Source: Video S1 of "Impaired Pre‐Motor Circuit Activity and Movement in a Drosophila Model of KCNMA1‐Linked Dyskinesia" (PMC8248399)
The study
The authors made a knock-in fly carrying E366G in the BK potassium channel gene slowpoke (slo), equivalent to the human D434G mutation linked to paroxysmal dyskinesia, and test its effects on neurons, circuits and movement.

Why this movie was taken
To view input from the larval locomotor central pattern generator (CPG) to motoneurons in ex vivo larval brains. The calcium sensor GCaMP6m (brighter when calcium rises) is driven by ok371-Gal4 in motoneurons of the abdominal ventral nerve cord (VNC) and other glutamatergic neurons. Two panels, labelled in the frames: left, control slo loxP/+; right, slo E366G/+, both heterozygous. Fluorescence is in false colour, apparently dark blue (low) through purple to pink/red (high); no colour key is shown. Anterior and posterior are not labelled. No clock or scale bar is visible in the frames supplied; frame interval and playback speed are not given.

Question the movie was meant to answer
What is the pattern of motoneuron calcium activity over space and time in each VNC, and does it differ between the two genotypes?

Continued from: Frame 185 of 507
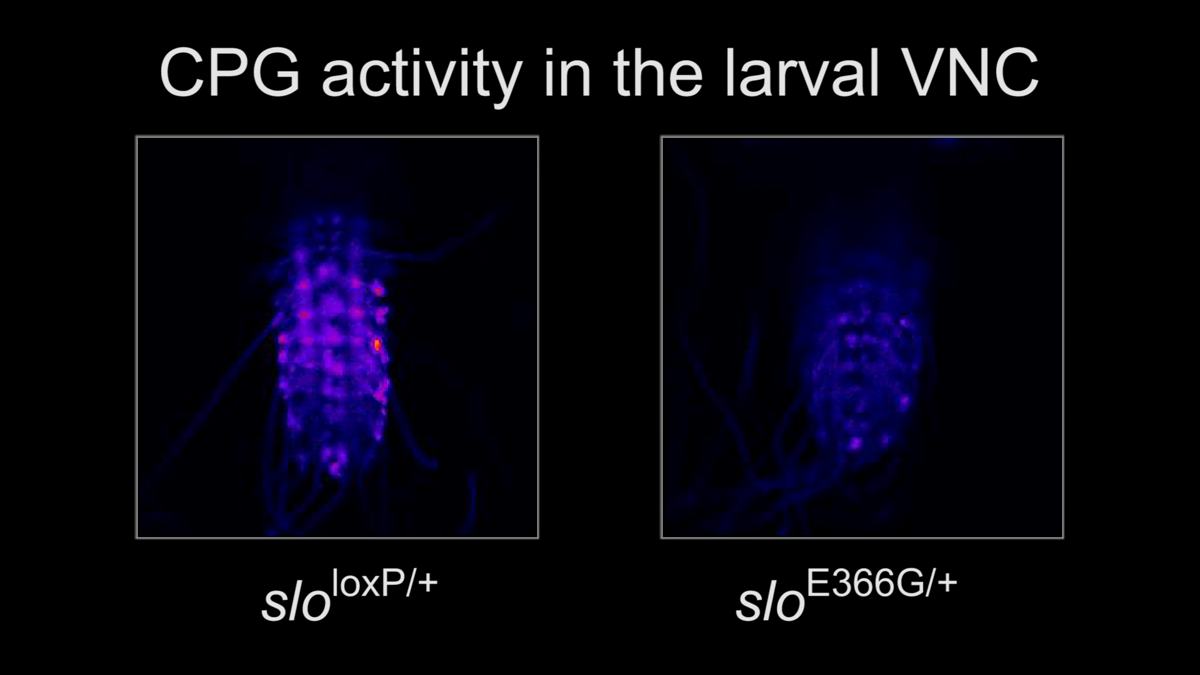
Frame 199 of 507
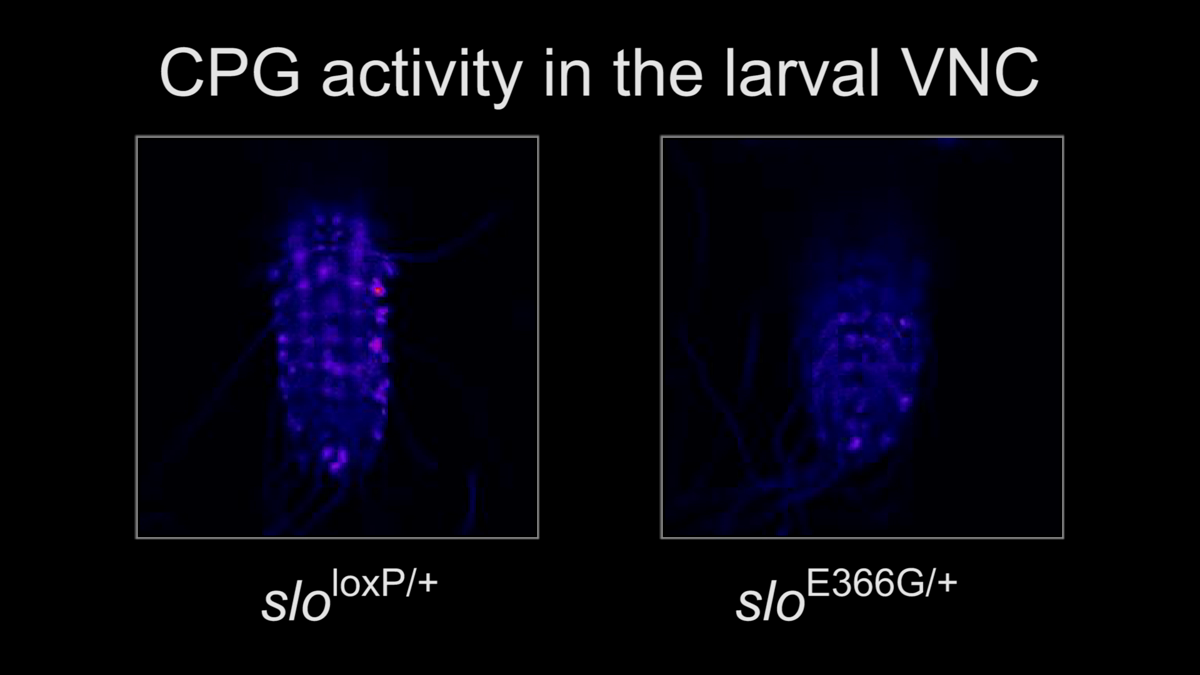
The control cord completes its third wave, so the pause delayed propagation without stopping it. Motoneuron calcium peaks in the most anterior neuropil on both sides while the mid-abdomen is already falling, then declines there too, and the nerves dim. The mid-abdominal drop is fast at first and then slows, again suggesting that premotor drive ends promptly and calcium clearance and GCaMP6m set the tail. The brightest lateral cluster shifts forward, and small cell groups beside the anterior nerve roots stay lit as the neuropil fades, consistent with somatic lag.

The same mid-to-posterior segment that kept one-sided signal after the first wave does so again. This recurrence points to a stable local feature, such as slower clearance, stronger labelling or focal depth, more than a chance event. No one-sided anterior burst follows this wave so far.

E366G/+ motoneurons settle near their post-wave level with a fading anterior haze and start no new burst. Their two waves reached the same anterior segments about 140 frames apart, twice the roughly 70 to 85 frames between the control waves seen so far.

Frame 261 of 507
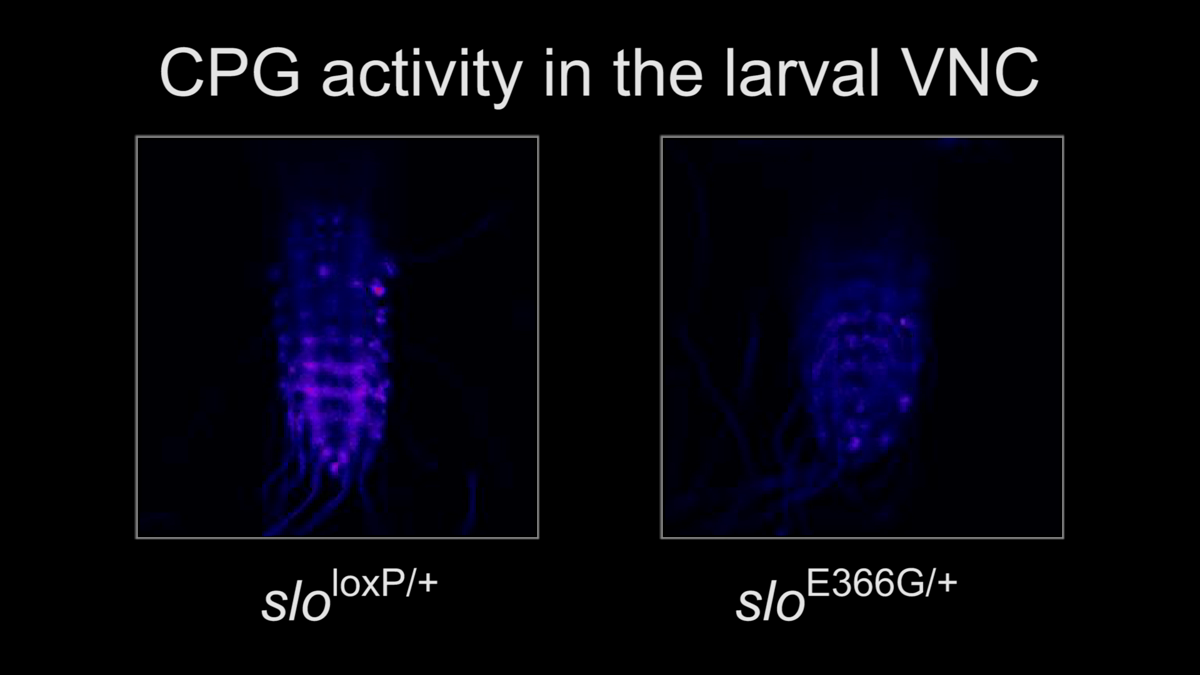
The control cord rests, then launches a fourth wave. Motoneuron calcium declines for about 50 frames, after which the posterior and mid-abdominal neuropil and nerves light within about ten frames, on both sides and across the midline. Onsets are now roughly 50 and then 120 frames apart, so each burst is stereotyped but the pause between bursts varies; the CPG probably waits for a threshold more than it keeps a fixed clock.

During the pause, anterior neuropil on one side holds its calcium while the other side fades, then drops quickly as the posterior burst begins, and its nerve dims too. Such a sudden fall after a plateau suggests that weak one-sided drive was switched off, which strengthens the case for inhibition ahead of the front.

E366G/+ motoneurons stay near baseline without a new burst. So far this cord has carried two forward waves, and the control cord has begun its fourth, consistent with rarer CPG output, though this is one preparation per genotype.

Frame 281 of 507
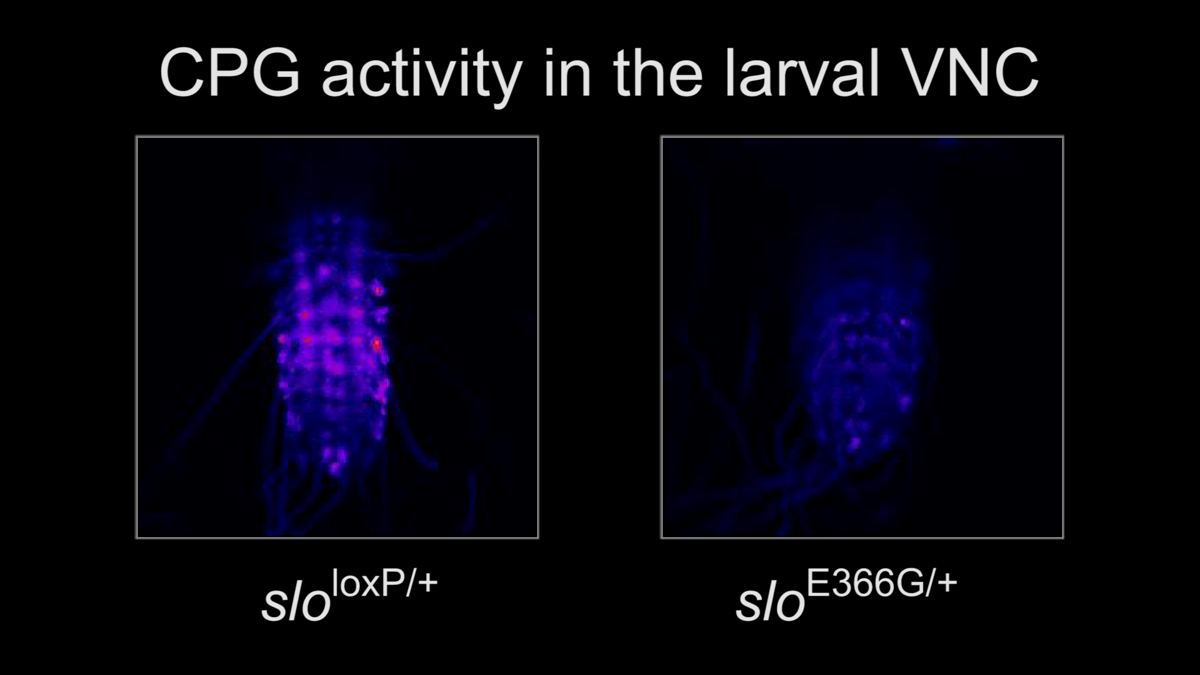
The control cord's fourth wave moves forward without the stall seen in the third. Motoneuron calcium first climbs in the posterior and mid-abdominal segments. The peak then shifts forward by one or two segments as the posterior neuropil darkens and the anterior neuropil fills on both sides. The nerves repeat the order: posterior ones fade, a mid-abdominal pair brightens, and an anterior nerve appears last.

Because the active zone still spans several segments, neighbouring motor pools probably overlap in their drive, although slow GCaMP6m decay exaggerates this. The third wave's pause therefore looks like variation in how readily excitation passes forward, not a fixed step in the cycle. The anterior neuropil that lost calcium at burst onset now regains it on both sides, consistent with temporary inhibition ahead of the front giving way to excitation.

E366G/+ motoneurons show no burst or nerve sequence during this wave. More than 100 frames have passed since their second wave peaked, so their silence is long but still shorter than the roughly 140 frames between their first two.

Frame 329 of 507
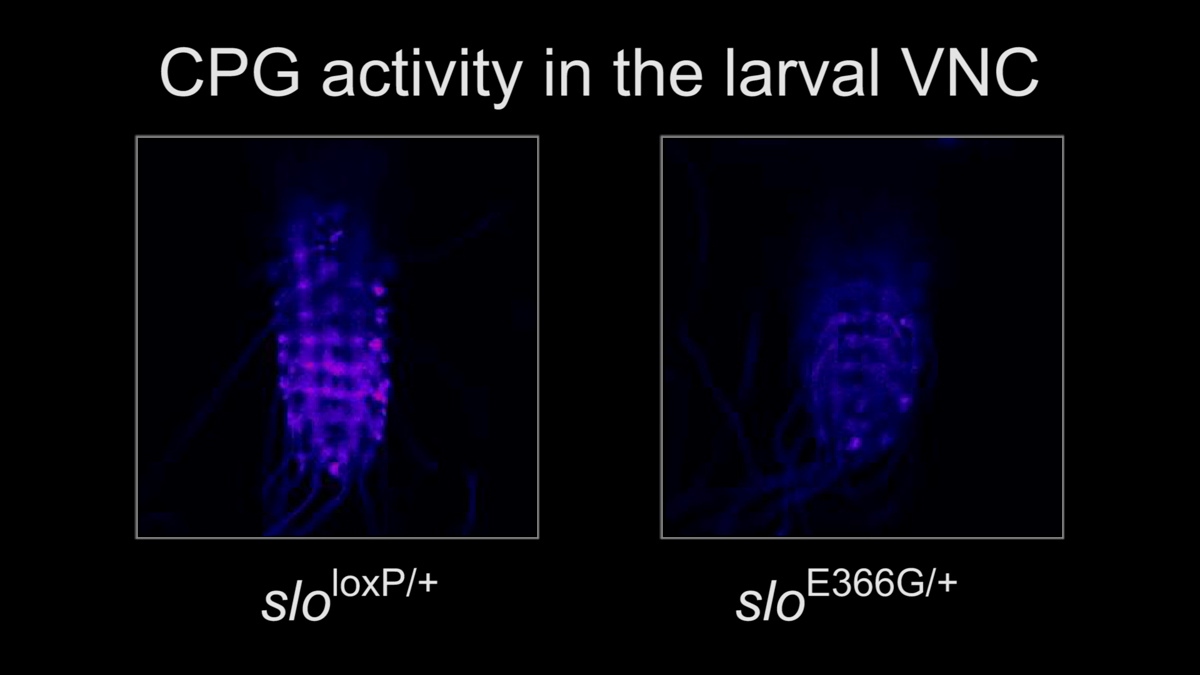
The control cord finishes its fourth wave, with the anterior neuropil filling on both sides as posterior segments darken, and fires a fifth posterior burst almost at once, about 35 frames after the last onset. This burst stops short: posterior and mid-abdominal motoneurons hold high calcium for roughly 15 frames, then the posterior segments lose about half of it without a bilateral front reaching the anterior segments.

Instead, anterior neuropil on one side and a few cells near the midline light up, as they did before the third wave, resembling a fictive head sweep. As this fades, posterior calcium and the nerves rise again. The alternation suggests that the posterior wave circuit and the one-sided anterior circuit inhibit each other, though shared upstream input could also switch them. The posterior drop is about as deep as in the third wave's stall, so failing and pausing may be degrees of one process. In other isolated cords, nearly a quarter of posterior bursts lead to no wave (PMC4637366).

E366G/+ motoneurons stay quiet until late, when neuropil in many segments and the long nerve brighten modestly together near frame 329, roughly 165 frames after the second burst peaked. This may open a third burst, but it is small and shows no front so far.

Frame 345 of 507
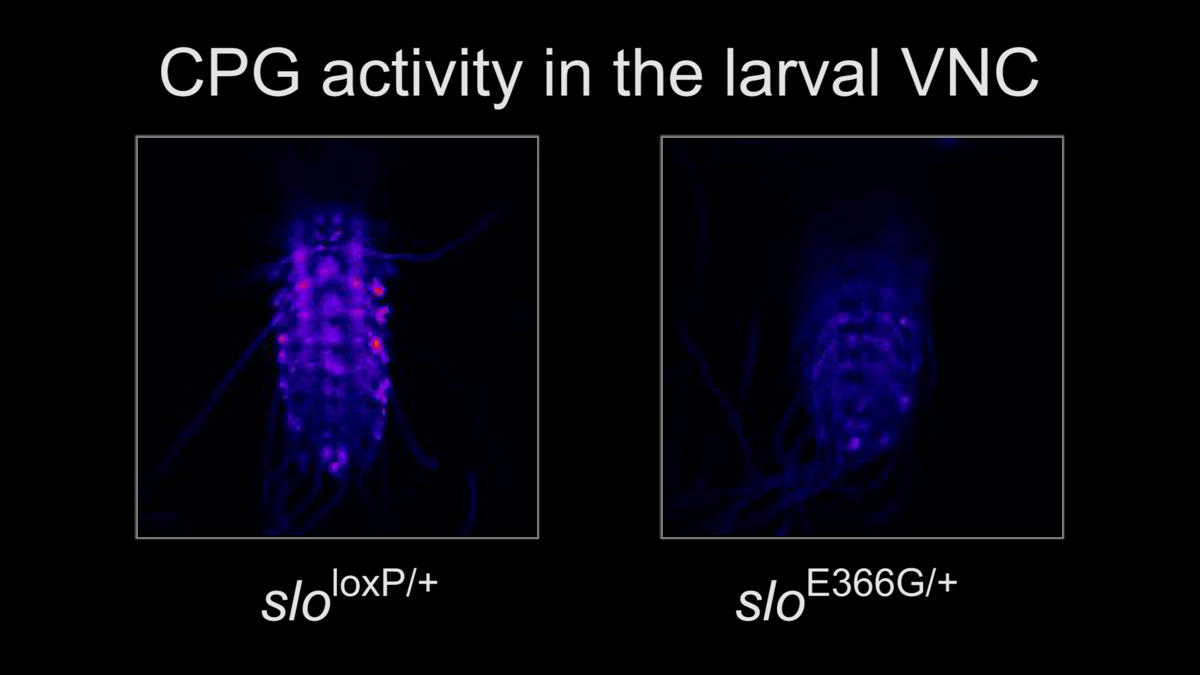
The control cord's renewed posterior burst becomes a full forward wave, so the failed fifth burst was followed by a successful attempt. Posterior and mid-abdominal motoneurons peak first. The posterior neuropil then darkens within a few frames, and the peak moves segment by segment into the anterior neuropil, which fills last along with its nerve. The brightest lateral cluster also shifts forward.

Anterior neuropil that had been active on one side only now has similar calcium on both sides. The wave therefore recruits the lagging side and restores bilateral drive, as expected if forward-wave premotor circuits are coupled across the midline and override the head-sweep-like state.

E366G/+ motoneurons do not build on their modest rise. It peaks near frame 330 and fades by about frame 338, then calcium starts to creep up again. The segments that took about eight frames to light in sequence during the second wave peak within two frames of each other here, and no clear haze moves ahead of them. This looks like weak, shared drive that failed to launch a wave.

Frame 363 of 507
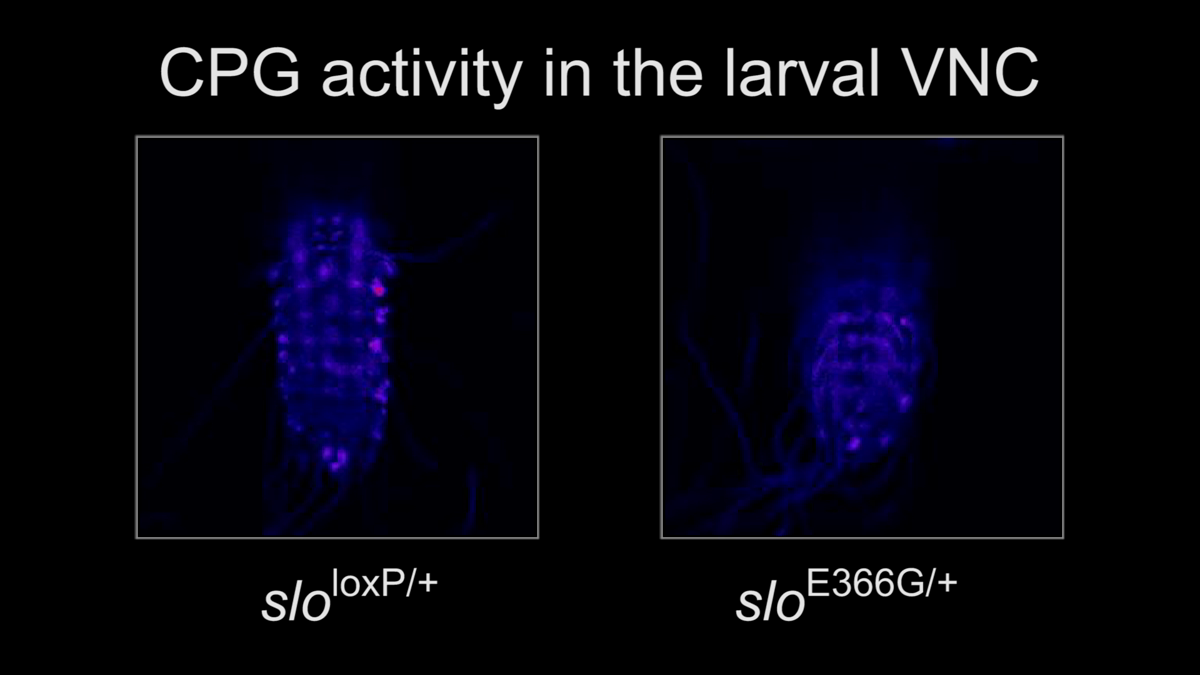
The control cord ends its wave as premotor drive leaves the anterior segments. Motoneuron calcium falls in the neuropil of both sides together, quickly at first and then slowly, and the anterior nerve dims with it. Cell bodies again outlast neuropil: the more posterior of the two brightest lateral clusters fades first, matching the order of the wave, and small groups beside the anterior nerve roots stay lit. The mid-to-posterior segment keeps its one-sided signal once more, supporting a stable local feature. No one-sided anterior activity or new posterior burst follows yet.

E366G/+ motoneurons regain calcium gradually in the mid-cord neuropil on both sides, passing the small peak seen just before. The weak event has therefore faltered and restarted. Several segments rise together without a visible front, resembling the slow lead-in to their second wave, so weak CPG excitation is probably building towards threshold. Their nerves brighten modestly as well.

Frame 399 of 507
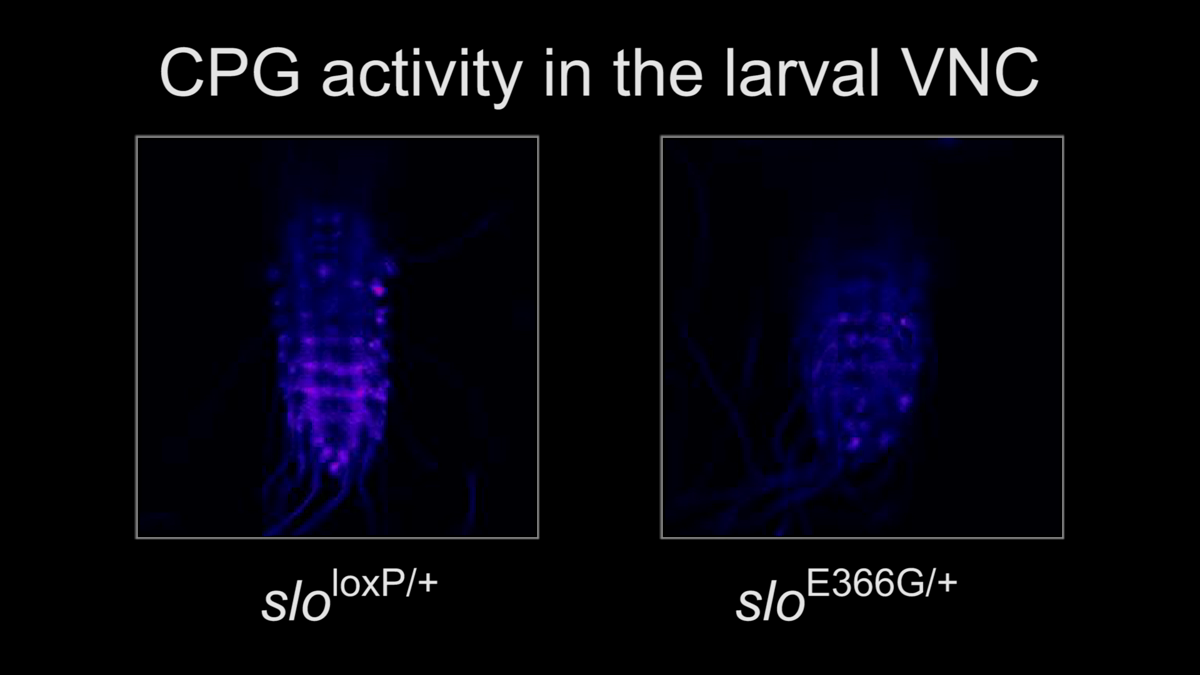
The control cord rests, then fires another posterior burst. Its motoneurons lose calcium gradually for about 30 frames, then neuropil in posterior and mid-abdominal segments and the posterior nerves light within about six frames, on both sides and across the midline. This onset comes roughly 70 frames after the renewed burst, so the pause again varies while recruitment stays abrupt. Anterior neuropil loses its residual calcium within the same six frames, now on both sides, and its nerve dims. Slow clearance alone would not speed up just then, so inhibition ahead of the front probably silences remaining drive on either side. Lit anterior cell bodies fall less, consistent with somatic lag. No forward movement is visible yet.

E366G/+ motoneurons peak near frame 366, then fade across the mid-cord, with nerves dimming. All in-focus segments peak within about two frames, and no front moves into the anterior haze. The excitation reached less than half the relative rise of this cord's second wave and did not propagate. Here CPG drive probably starts but fails to become regenerative, although poorer preparation health could also explain this.

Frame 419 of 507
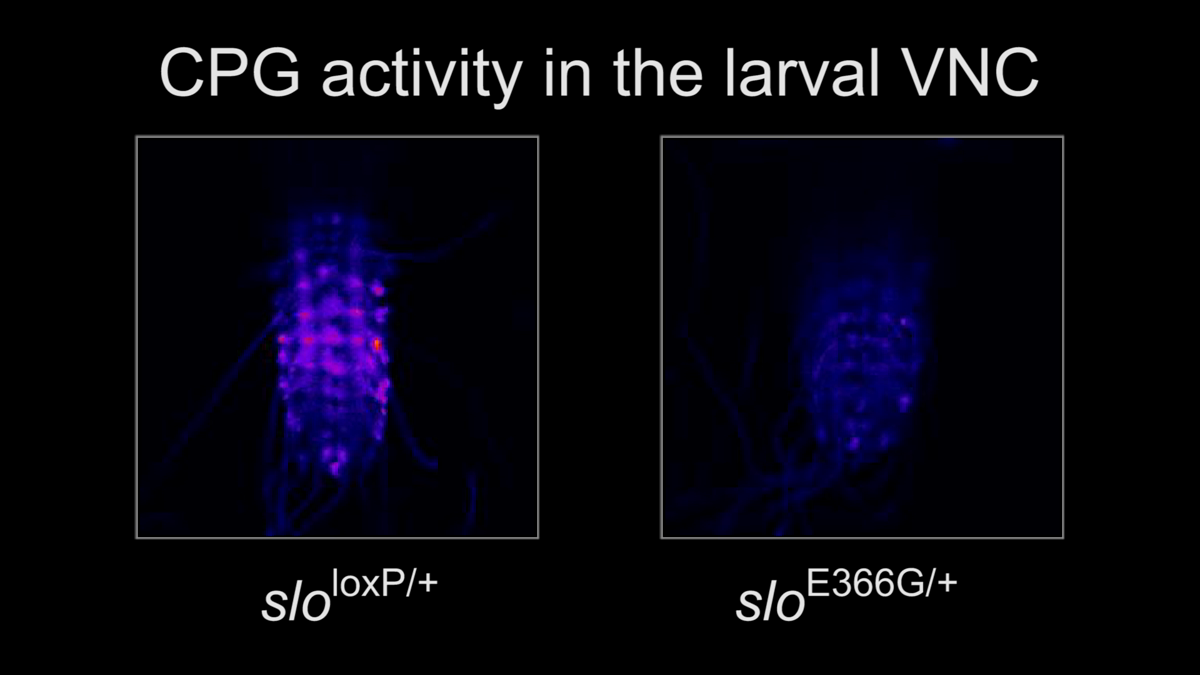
The control cord turns its posterior burst into another forward wave, without the stall seen in the third. Motoneuron calcium climbs for about seven frames in posterior and mid-abdominal neuropil. The peak then moves forward by roughly two segments in the next dozen frames, while the posterior neuropil darkens. Posterior nerves fade, a mid-abdominal pair brightens, and an anterior nerve follows. Anterior neuropil that dropped at burst onset refills on both sides, again as if inhibition ahead of the front gives way to premotor excitation. One mid-abdominal lateral cluster is still intensifying as neuropil behind it dims, consistent with somatic lag.

E366G/+ motoneurons stay low, and their nerves show no sequence, so the faltered event leads to no wave here. Because a front was resolved in this same cord during its first two waves, sensor blur and focus do not readily explain its absence from the weak events; drive too weak to pass from segment to segment is likelier.

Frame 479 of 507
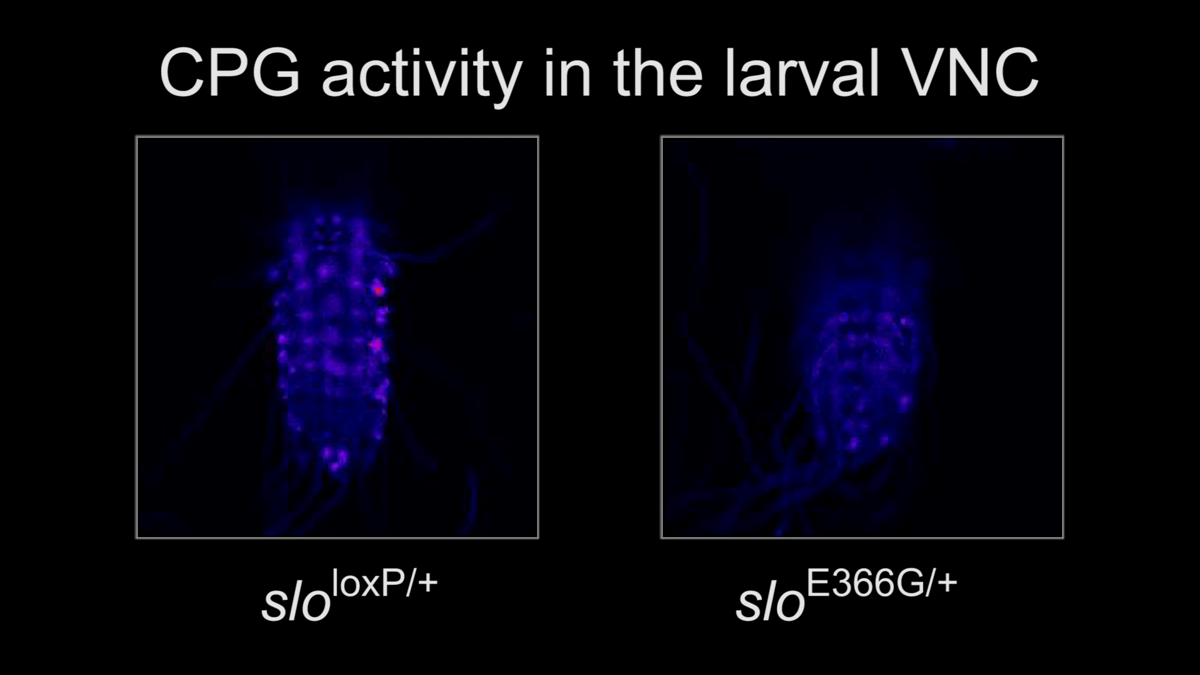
The control cord completes one forward wave and runs another straight after it. As anterior motoneurons finish, posterior neuropil and nerves switch on bilaterally, roughly 35 frames after the previous onset. Calcium builds there, then the peak moves through the mid-abdomen to the anterior neuropil and nerve before declining. A similarly short gap preceded the failed fifth burst, so brief recovery alone does not explain that failure; competition from the one-sided anterior circuit remains a better candidate.

Anterior calcium drops sharply as the new burst begins, but after this latest wave, when no burst follows, it soon levels off into a gentle decline. That contrast strengthens the case for inhibition ahead of the front.

E366G/+ motoneurons stay low through both waves, then gain modest calcium across mid-cord segments on both sides, and several nerves brighten. This may open another weak event, more than 100 frames after the last one peaked. The segments rise together and no front is visible, as in the other weak events, so CPG drive again seems to be below what launches a wave.

